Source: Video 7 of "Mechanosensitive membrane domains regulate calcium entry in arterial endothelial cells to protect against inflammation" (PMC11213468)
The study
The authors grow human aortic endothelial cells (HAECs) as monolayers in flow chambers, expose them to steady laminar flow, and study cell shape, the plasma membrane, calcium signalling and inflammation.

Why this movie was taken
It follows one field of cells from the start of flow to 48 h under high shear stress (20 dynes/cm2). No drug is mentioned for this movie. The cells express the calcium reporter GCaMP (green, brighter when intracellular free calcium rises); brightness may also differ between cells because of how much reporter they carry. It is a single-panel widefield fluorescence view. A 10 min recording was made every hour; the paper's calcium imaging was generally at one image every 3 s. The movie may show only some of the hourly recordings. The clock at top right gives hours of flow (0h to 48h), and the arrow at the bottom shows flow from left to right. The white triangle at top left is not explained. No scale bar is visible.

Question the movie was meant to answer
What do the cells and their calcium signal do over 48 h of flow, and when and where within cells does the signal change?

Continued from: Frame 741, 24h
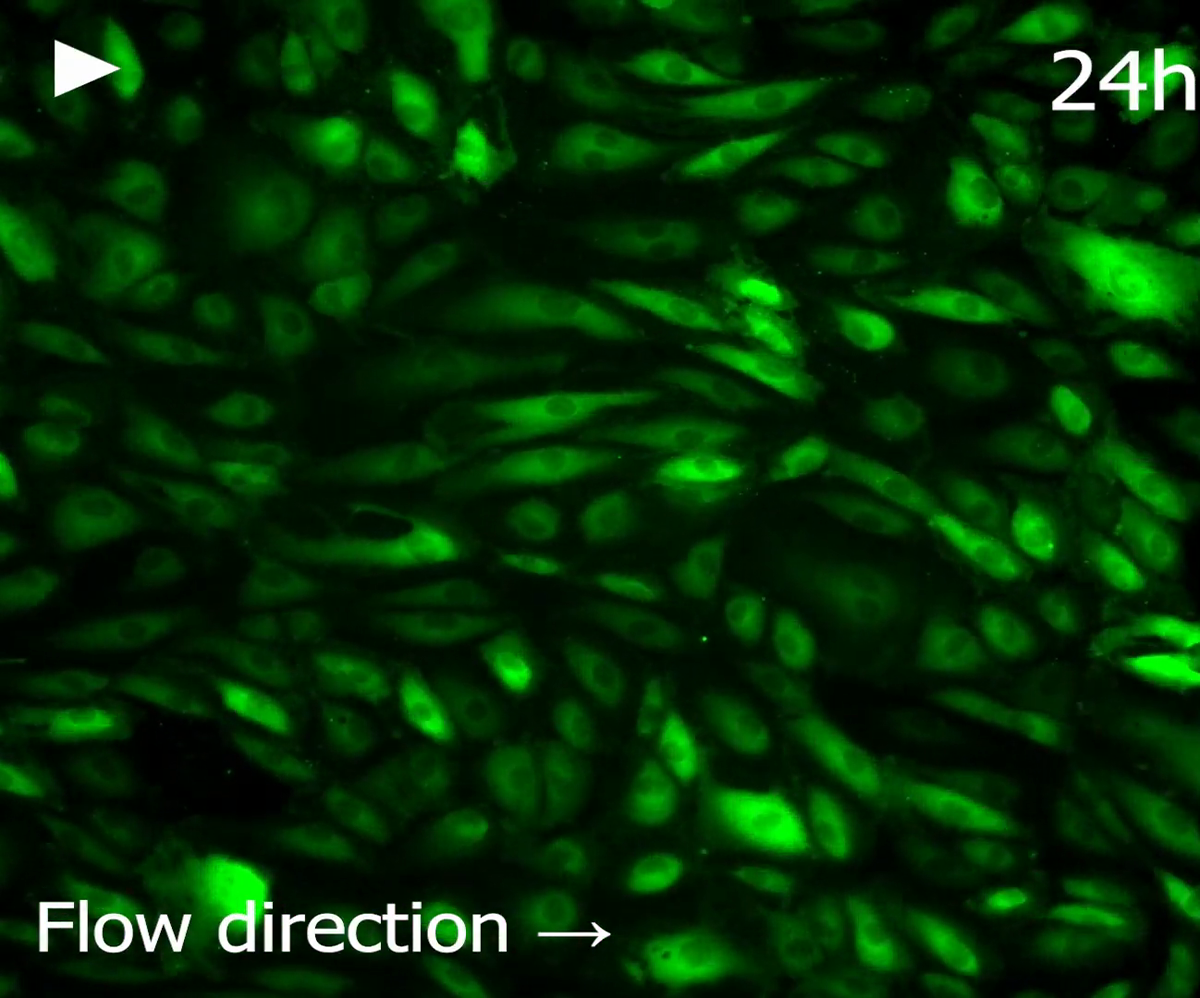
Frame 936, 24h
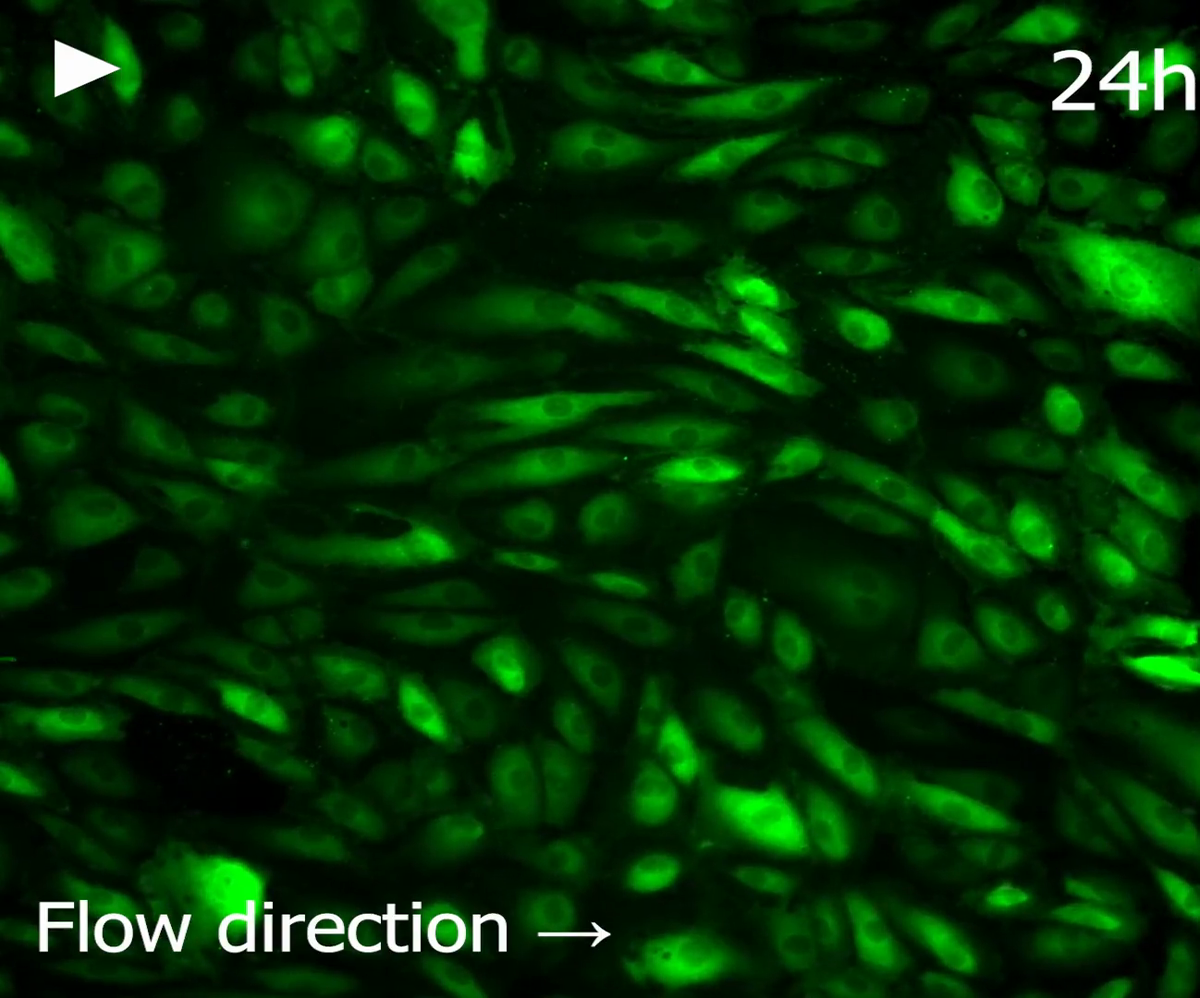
Within this 24h recording the endothelial layer holds its patchy alignment, but local calcium signals appear at tapered cell ends. A long, pale streamwise cell in the middle layer brightens only at its downstream end about 5 min in, by roughly 80%, and is back to rest 12 s later without moving. At the upstream edge of the field, a thin process flashes several times over the recording. Such speed and repetition fit calcium entry and clearance, not thickening; a mechanosensitive channel or ER release could supply it.

Shape barely changes over minutes, as expected if alignment builds through hours of adhesion and cytoskeletal turnover. A tiny upstream shift shared by many cells could be stage drift. The very bright cell beside the dark area spreads a ragged, thin margin upstream, probably by actin-driven protrusion, while the bright, jagged cell in the upper layer becomes smoother and narrower. The frayed cell in the oblique bundle stays attached, which modestly favours ruffling over death.

The cell around the dark slit remains steadily brightest downstream, unlike the brief flashes, so thickness could still explain its polarity. No layer-wide rise appears.

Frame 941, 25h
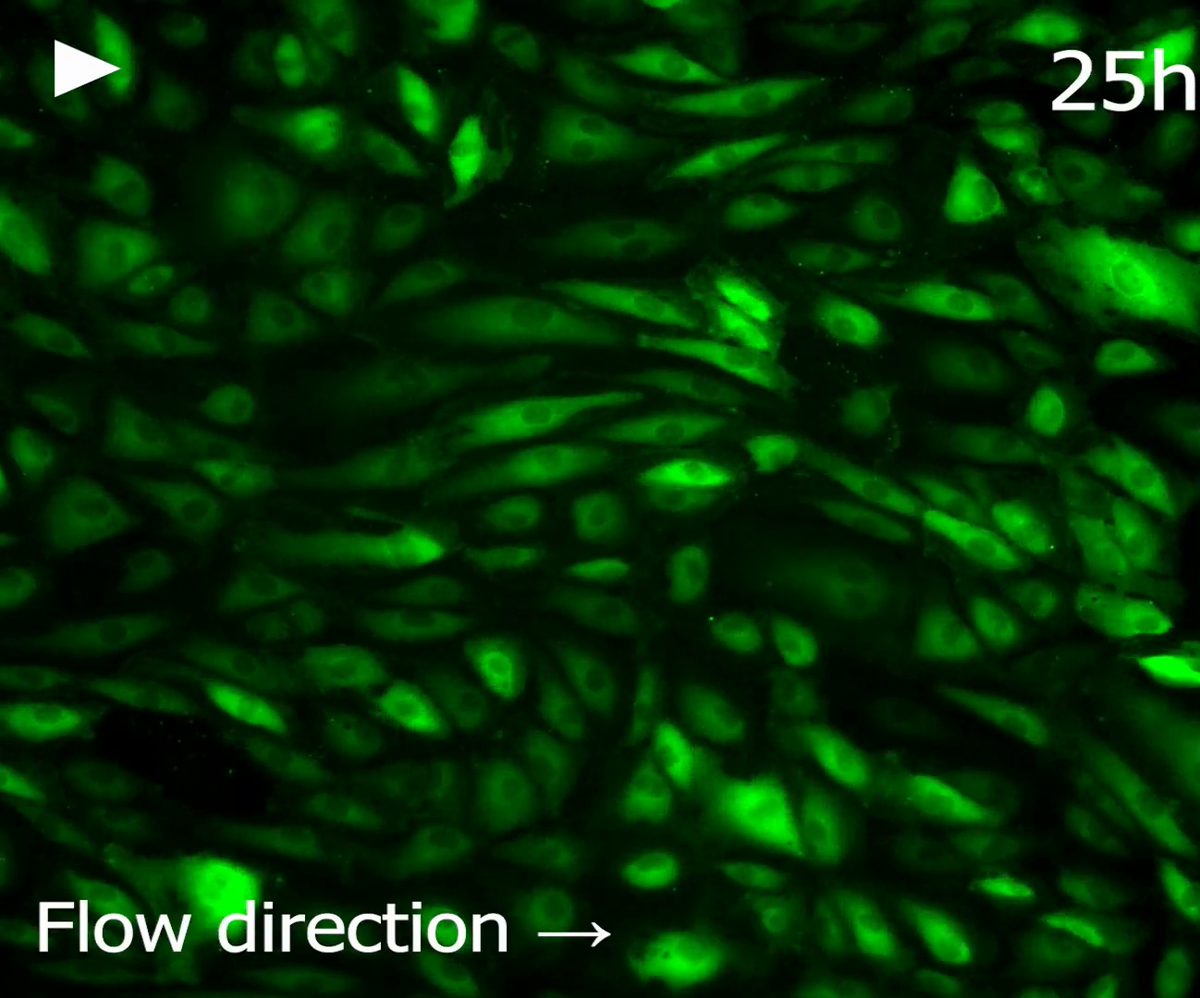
Much of the endothelial layer is creeping upstream while keeping its patchy alignment. Many upper and middle cells shift against the flow by a fraction of a cell length, while several bright lower cells and the large bright downstream cell hardly move. Uniform stage drift cannot explain that difference. Cells probably pull on neighbours through VE-cadherin junctions as their adhesions turn over.

Individual cells still move independently. At the downstream edge, one of two adjacent bright cells moves further upstream and flattens, revealing its nucleus, while its partner stays. A nearby compact cell spreads and dims, probably by thinning rather than a calcium fall. A small spindle in the middle becomes stubby as it retracts.

The frayed cell is smoother and packs lengthwise beside its neighbours, further favouring ruffling over death.

No layer-wide GCaMP rise appears. The slit in the upstream-stretched cell narrows, yet its downstream end stays brightest, so the slit alone does not explain that polarity; thicker rear cytoplasm still could.

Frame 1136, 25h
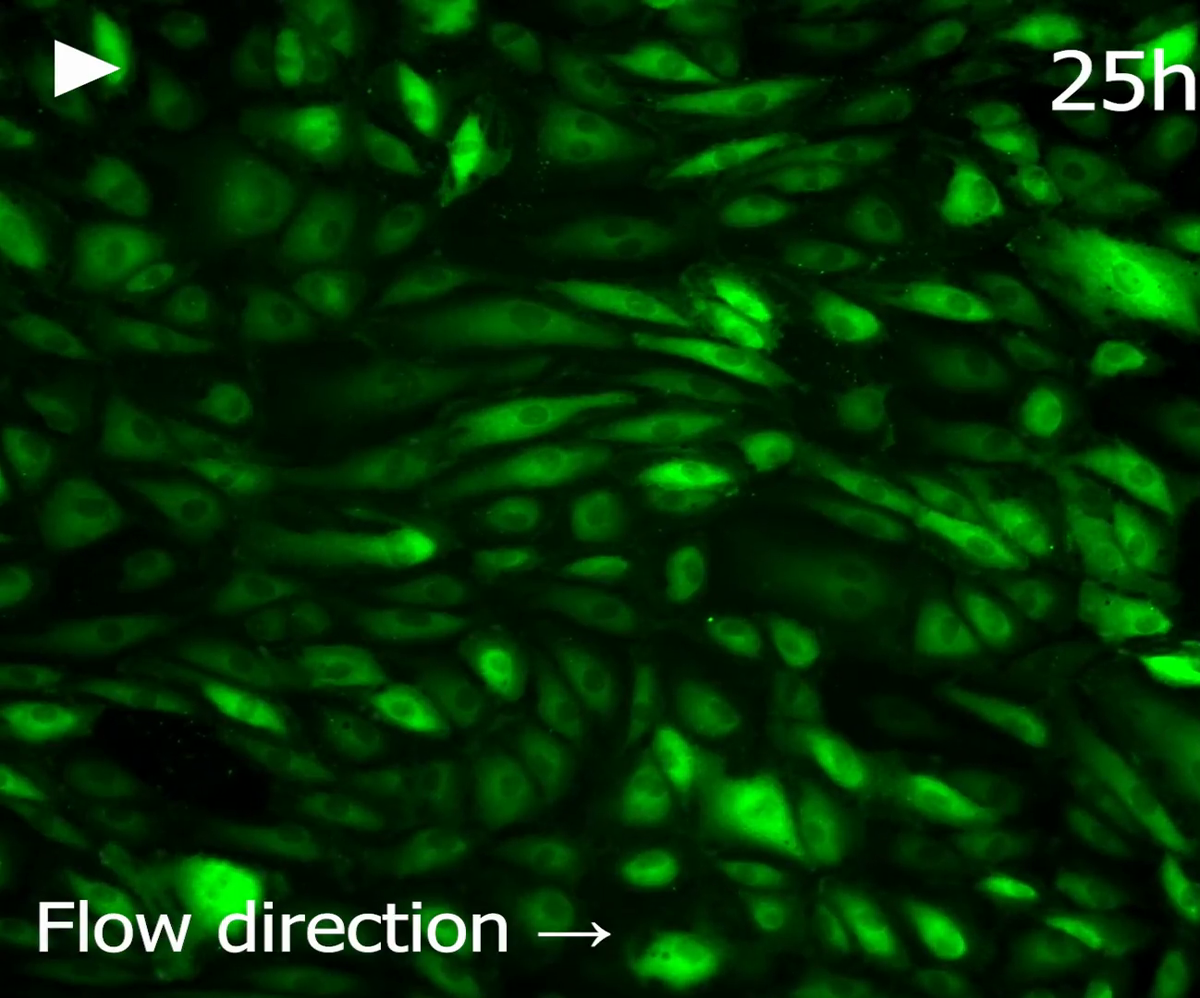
The endothelial layer holds its patchy alignment through this 25h recording while brief calcium signals recur locally. The pale mid-layer cell that flashed at 24h brightens again at its downstream end soon after the start and about 8 min in, by roughly half each time. Near the lower downstream margin, a dim small cell or cell end flashes to several times its resting signal at about 7.4 min and is dark again within about 24 s. Neither place changes shape, so calcium entry or release explains these better than thickening.

The upstream-stretched cell with the dark slit draws its downstream end slightly upstream, mostly in the first half, while small neighbours barely shift. This fits delayed rear retraction, probably through adhesion release and actomyosin contraction. Its bright rear narrows and brightens by about 15%, but the total signal there stays the same. Cytoplasm bunching in a shrinking rear is therefore the better explanation for this steady polarity.

A compact bright cell downstream becomes slightly rounder, and the bright pair in the middle keeps a ragged margin, consistent with ruffling. The dark area stays open. No layer-wide rise appears.

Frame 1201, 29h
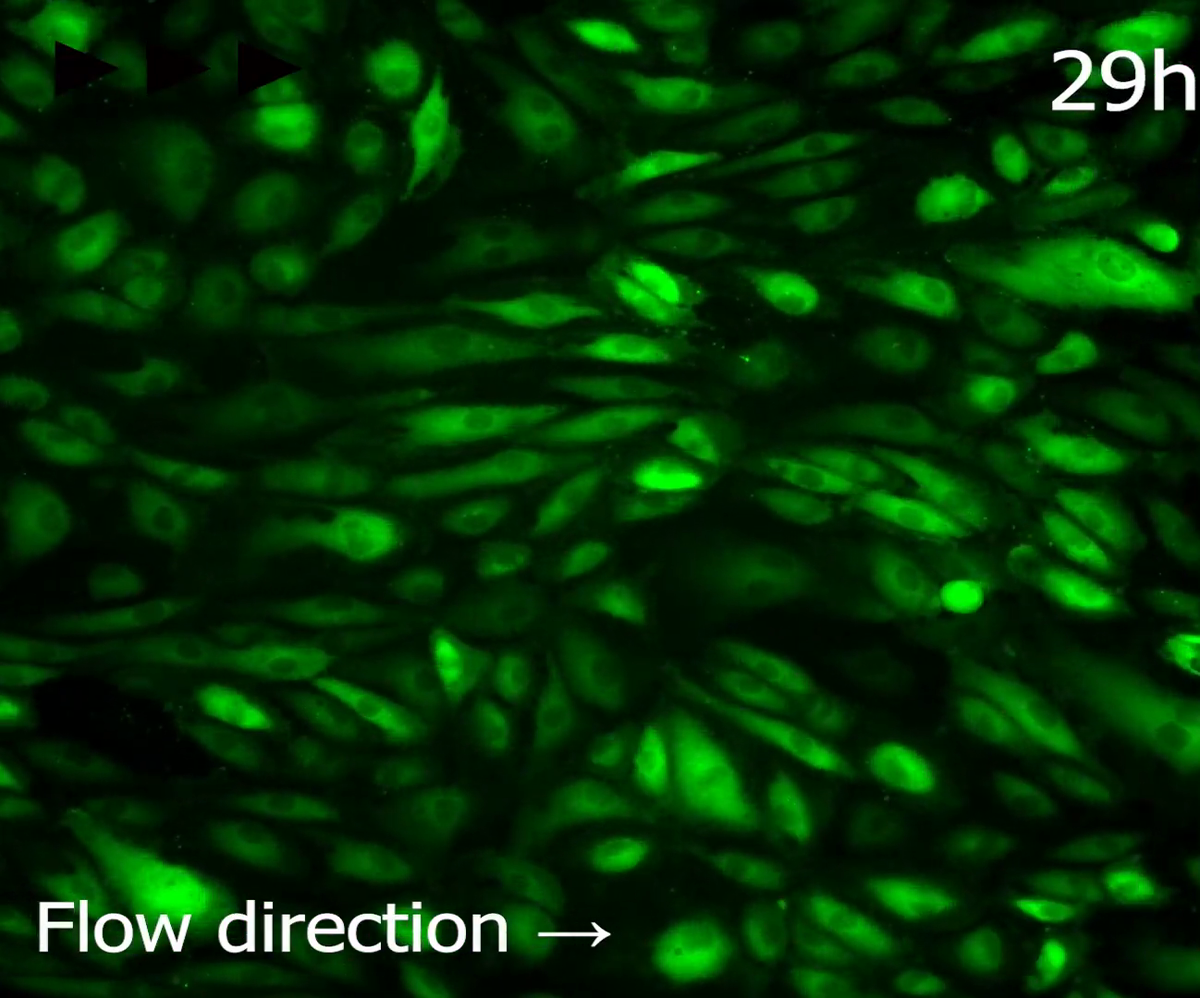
The endothelial layer keeps refining its patchy alignment as cells slim down beside one another. Near the downstream edge, two broad, irregular cells become slender parallel ovals by 27h. The large bright cell above them turns from oblique to nearly streamwise by 29h, and two small ovals lower down become a parallel pair. Actin bundles and junctions probably reorganise together. The ragged bright pair moves about a cell length upstream while the bright cell just below barely shifts, so cell migration continues.

Among two neighbouring cells in the downstream half, one curls by 27h, contracts by 28h and is a small, smooth, very bright sphere without a visible nucleus at 29h. Mitotic rounding or death with detachment could explain this; thickening alone would raise GCaMP.

The upstream-stretched cell shortens, and its downstream spot spreads into a rounded body around a visible nucleus. Its polarity is therefore changeable, and cytoplasmic redistribution is a strong explanation, though a calcium change remains possible. No layer-wide rise appears.

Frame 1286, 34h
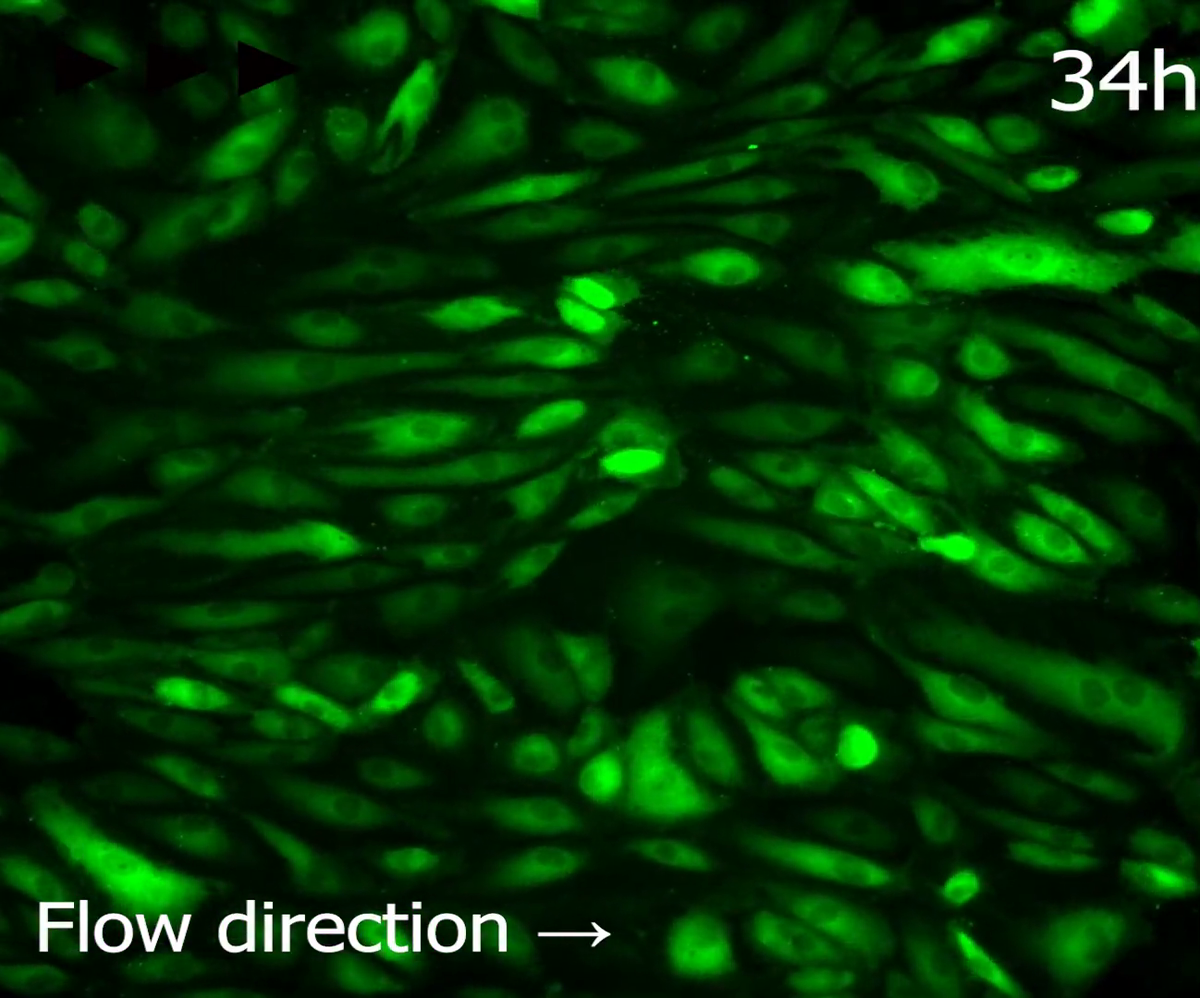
The endothelial layer keeps moving upstream unevenly, and an aligned cell signals at its rear. At 31h, in the upstream half, a streamwise cell's downstream end brightens about threefold in one moment and is dark before and after, without reshaping. Local calcium entry or release is the likely cause.

The formerly upstream-stretched cell shows a different pattern: it extends a long process against the flow again, and GCaMP is again strongest in its wedge-shaped downstream end. Polarity that fades on shortening and returns on stretching fits thick cytoplasm gathering at the rear.

The bright sphere from 29h becomes two-lobed at about 31h, then two nearly equal bodies at 32h that become unequal by 33h. By 34h only one elongated bright body with a thin process is clear. The equal lobes resemble division, but the loss of one and the lack of respreading favour blebbing of a dying cell or failed division. Another oval cell, in the lower downstream half, rounds into a bright sphere by 34h, its fate open.

The large bright downstream cell advances upstream with ragged margins, probably ruffling. The fan-shaped cluster still lies across the flow. No layer-wide calcium rise appears.

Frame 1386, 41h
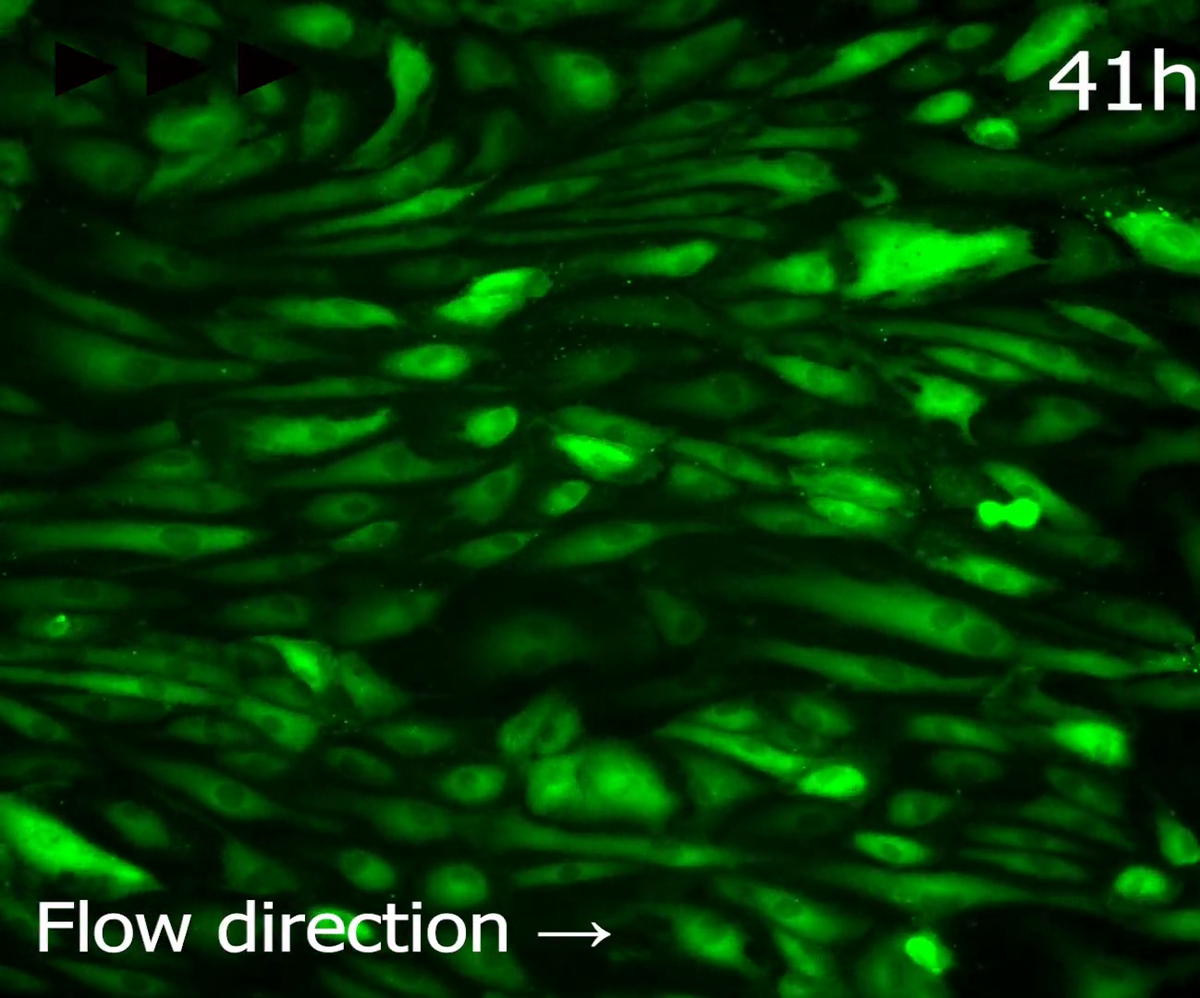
The endothelial layer is still losing and replacing cells while most of it creeps upstream as slim, roughly streamwise spindles. The suspected dying body on the downstream side breaks into a beaded trail at 36h and is gone by 37h, which makes death and detachment, with flow carrying the remains away, more likely than division. Nearby, another cell compacts by 38h, rounds up at 39h, lengthens at 40h and is two nearly equal lobes joined by a narrow waist at 41h, which fits cytokinesis. The sphere seen lower down at 34h flattens to an oval without dividing or breaking up, so rounding alone predicts neither fate.

The large bright downstream cell draws in its tapered rear while its broad upstream edge advances. A smaller neighbour also moves upstream, trailing a thin downstream tail. Adhesion release and actomyosin contraction probably pull these rears in. Neither tail is brighter than its cell body, so rear-high GCaMP is not a constant feature of upstream movement. No layer-wide rise appears.

